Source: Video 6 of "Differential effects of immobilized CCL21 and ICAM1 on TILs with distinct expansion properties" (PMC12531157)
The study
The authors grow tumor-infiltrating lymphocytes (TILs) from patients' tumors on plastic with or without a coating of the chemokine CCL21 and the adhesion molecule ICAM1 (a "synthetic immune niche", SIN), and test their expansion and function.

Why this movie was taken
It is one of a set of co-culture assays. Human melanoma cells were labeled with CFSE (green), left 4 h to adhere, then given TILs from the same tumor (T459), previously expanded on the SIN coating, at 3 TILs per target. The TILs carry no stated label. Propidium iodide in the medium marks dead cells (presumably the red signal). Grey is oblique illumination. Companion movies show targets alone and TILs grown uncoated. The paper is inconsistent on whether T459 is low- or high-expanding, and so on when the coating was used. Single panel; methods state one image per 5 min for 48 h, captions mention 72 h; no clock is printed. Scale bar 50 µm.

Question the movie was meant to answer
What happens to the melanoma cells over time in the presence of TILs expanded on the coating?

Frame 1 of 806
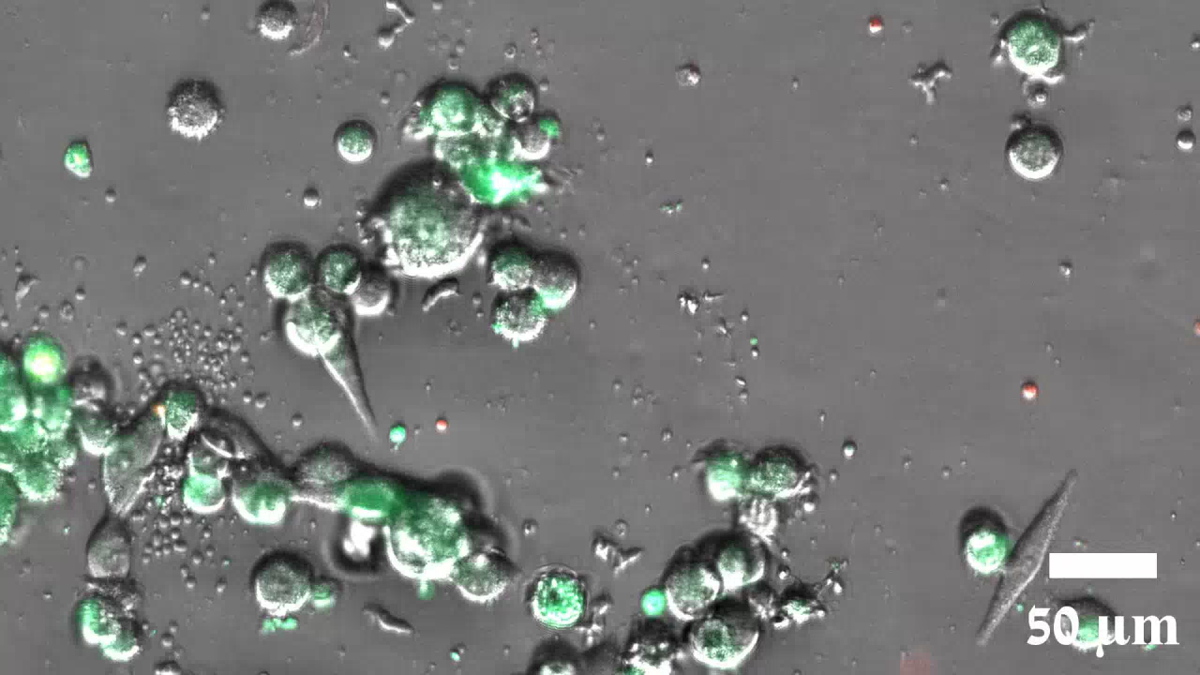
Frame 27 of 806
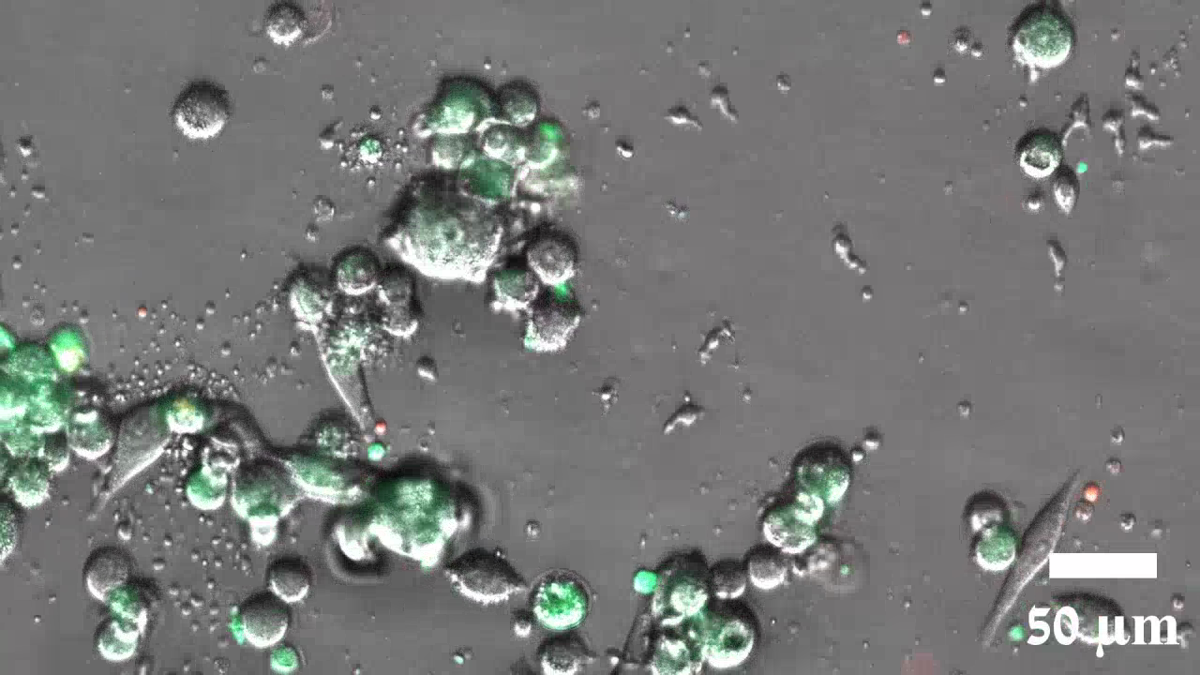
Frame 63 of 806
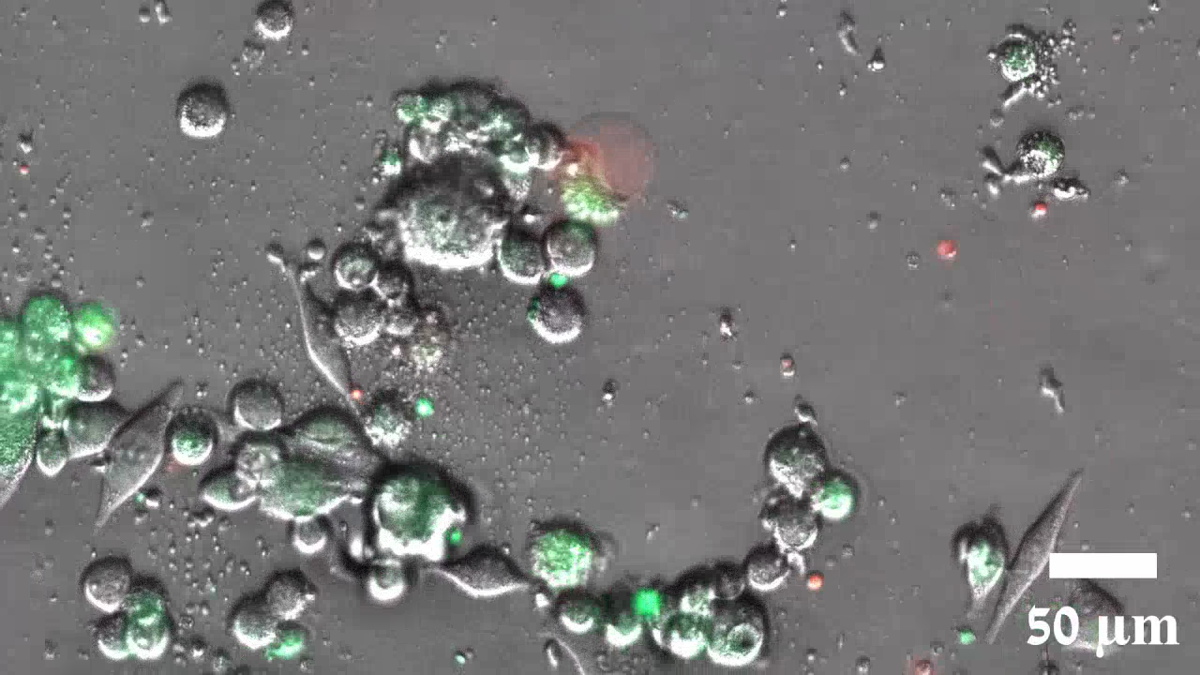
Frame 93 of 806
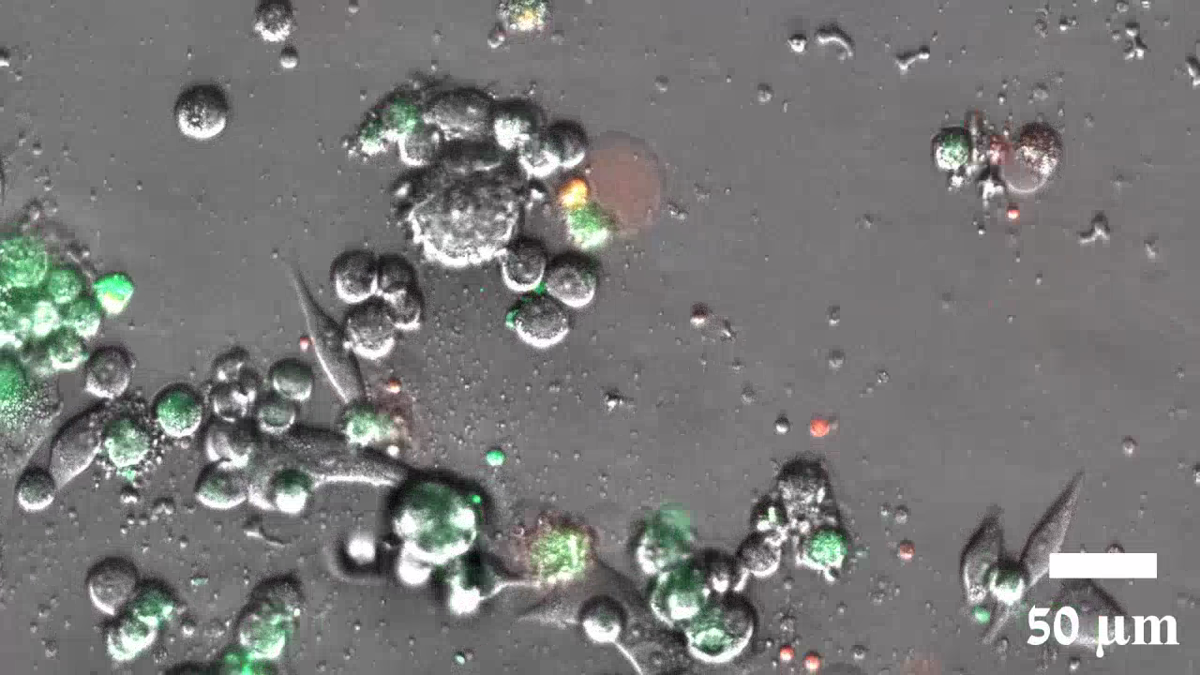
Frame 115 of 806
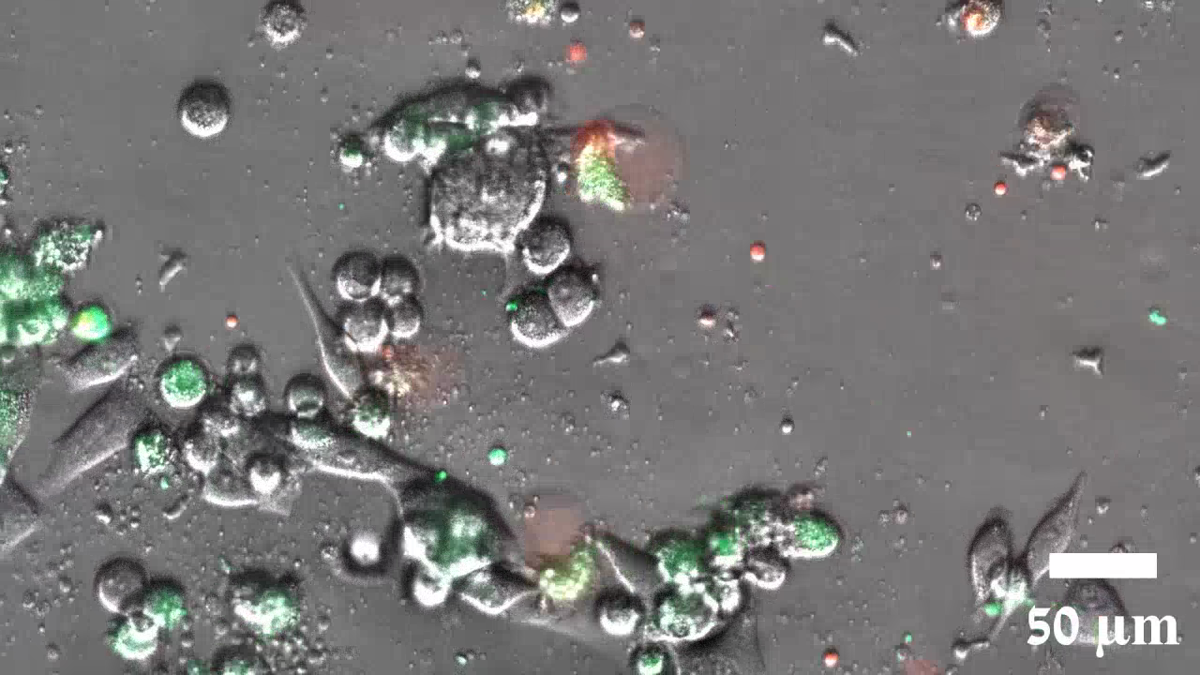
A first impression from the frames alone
Living cells lose CFSE while inert or dying bodies keep it, so late CFSE brightness marks arrest rather than health. Seen: most targets carry CFSE at frame 1. The giant cell and several spread or smooth cells have little left by about frames 92-147, long before they collapse. Two smooth round cells that never spread stay bright to about frame 391, and a tiny CFSE bead stays bright over the same period, so uniform photobleaching does not explain the difference. Established: CFSE-bound protein is lost by turnover and efflux and is halved by division. Inference: retention may report low metabolic activity. The round cell that stained abruptly at frames 399-401 may then have been an arrested cell whose membrane failed passively, not a healthy target lysed directly by a TIL. This would weaken the two-death-routes reading and any count that uses CFSE as a living-target mask.

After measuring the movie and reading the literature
Bright late green cell was probably already dead
Most living melanoma cells followed here, round or spread, lost their visible green dye, and the brightest late round cell was probably a corpse: it swelled and turned faintly red about 21 hours before it abruptly lost part of its green dye.

What could not be tested comes first: there are no raw channels, no viability sensor and no bleaching control. Cause and viability are therefore inferred, and the main new event is one cell.

CFSE is used here as the colour of a living target; the supplement says live target cells appear green. The first reader proposed that living cells fade while inert ones stay bright, so late brightness marks arrest.

The fading holds. In the co-culture 6 of 7 tracked living cells fell to about zero by frame 125; in the targets-alone movie 5 of 8 lost at least 40%. Three of those 8 did not: one fell 12%, one was flat and one rose, the last two with bright neighbours against them. Killing is not needed for fading.

The link to spreading does not hold. Of 7 cells that stayed round, 6 faded. One went from 28.5 to 2.8 by frame 125 and stayed round and PI-negative to the end. Inert bodies are mixed: a sphere and a fragment held their signal, with clipped pixels, while a granular dead body lost half by frame 447.

Cell A, the bright round cell, is better read as a corpse. At frames 147-153 its red rises by 26-30 units under every unmixing tried, it swells from 21.5 to 24.4 um and loses half its relief. That is some 250 frames before the event first read as staining. At 399-403 green falls by 40-48%, while red changes by -4% to +21%. The raw red-minus-blue difference does jump then, which explains the first reading, but raw red barely moves and raw green drops. Against this, the red is weak and granular, and the interior texture of A does not freeze as in clear dead bodies. I put death or permeability from 147 at 0.75. Two membrane failures in one corpse is an inference, and a search of Movies 4 and 5 found no second case.

Display matters. One grey cell has exactly zero green in every pixel, suggesting a floor, and one near-grey spindle turns green as it shrinks and dies. Brightness in a dying cell is not always retention.

Most of this is known biology: dye entry and protein release are separable in dying cells (PMC10657445), and killing assays count CFSE-positive dead targets (PMC8624610). The practical lesson for the two T459 movies measured or viewed beside this one is that green alone is a poor sign of life: living cells can be grey, and a probable corpse can be bright green.

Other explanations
1. Arrested living cell A fails passively at 399-401 (first reader). For: smooth, round; interior texture still changes; raw R-B jumps at 399-403. Against: red and swelling at 147-153; raw G, not raw R, makes the later jump. 0.15 for A. For cell B (red low and flat, texture mostly static, lag-2 median 0.89) arrest is open: 0.3.
2. Red in A is autofluorescence or spill. For: granular; a neighbouring dead body reddens slowly, 4 at frame 133 to 15 at 177. Against: A's jump is abrupt and coincides with swelling; a grey control stays at 0. 0.18.
3. Uniform bleaching explains all fading. Against: a sphere and a fragment hold signal. For: both may hide loss by clipping, and db518 falls by half by 447. 0.12.
4. Display floor plus geometry is the whole story. For: checks. Against: rd1128 fades without changing shape. 0.15; near certain as a contributor.
5. A TIL hit causes the green drop. For: motile cells near A at 397 and touching at 403. Against: the drop begins by 401 and A was already red. 0.15.
6. Focus or rotation causes the drop. Against: it persists from 403 to about 465 and relief barely changes. For: green partly recovers to 28-32 by 465-513. 0.15.

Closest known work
Nearest opened: PMC10657445. In secondary necrosis NINJ1 loss lowers LDH release but not Sytox Green entry, so small-dye entry and large-protein release are separable. Same: a dead cell can admit a dye yet keep protein. Differs: fibroblasts, population readouts, genetics. Left as new: one CFSE-labelled melanoma cell with about 21 h between the two, mechanism untested.
PMC10987646 (opened): PI entry precedes LDH release in ferroptosis; balloons persist without NINJ1. Same order, different trigger and cells.
PMC8624610 (opened): CFSE+ targets counted dead by 7-AAD, so dead targets retain CFSE at 4 h; flow, not tracking.
PMC6446909 (opened): CFSE halves with each division; nothing on corpses in the passages read.
Not opened: PMC3442097 (abstract, killing scored by CFSE loss); PMC10611922 (abstract: pyroptotic cells release soluble proteins of any size early, so a long delay is not universal).

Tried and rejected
Failure to spread as predictor of retention: 6 of 7 round cells fade. First staining of A at 399-401: red already at 147-153. Exactly flat red at 399-403: withdrawn, range -4% to +21%. Texture motion as a viability test: A lies between living and dead at lag 2 and nearer living at lag 20; rotation confounds it. Whole-field green: Movie 4 falls 3731 to 609, but Movies 5 and 6 rise late, so unusable. First red calibration failed with a file error, redone in a check (32,073 red pixels, median 0.17, wide spread). Tracks discarded: bead, late bead2, db1040, rd235, B before 261, spindle, several in Movie 5. Search for a second two-step event: none; the searcher breaks tracks often, so its silence is weak evidence.

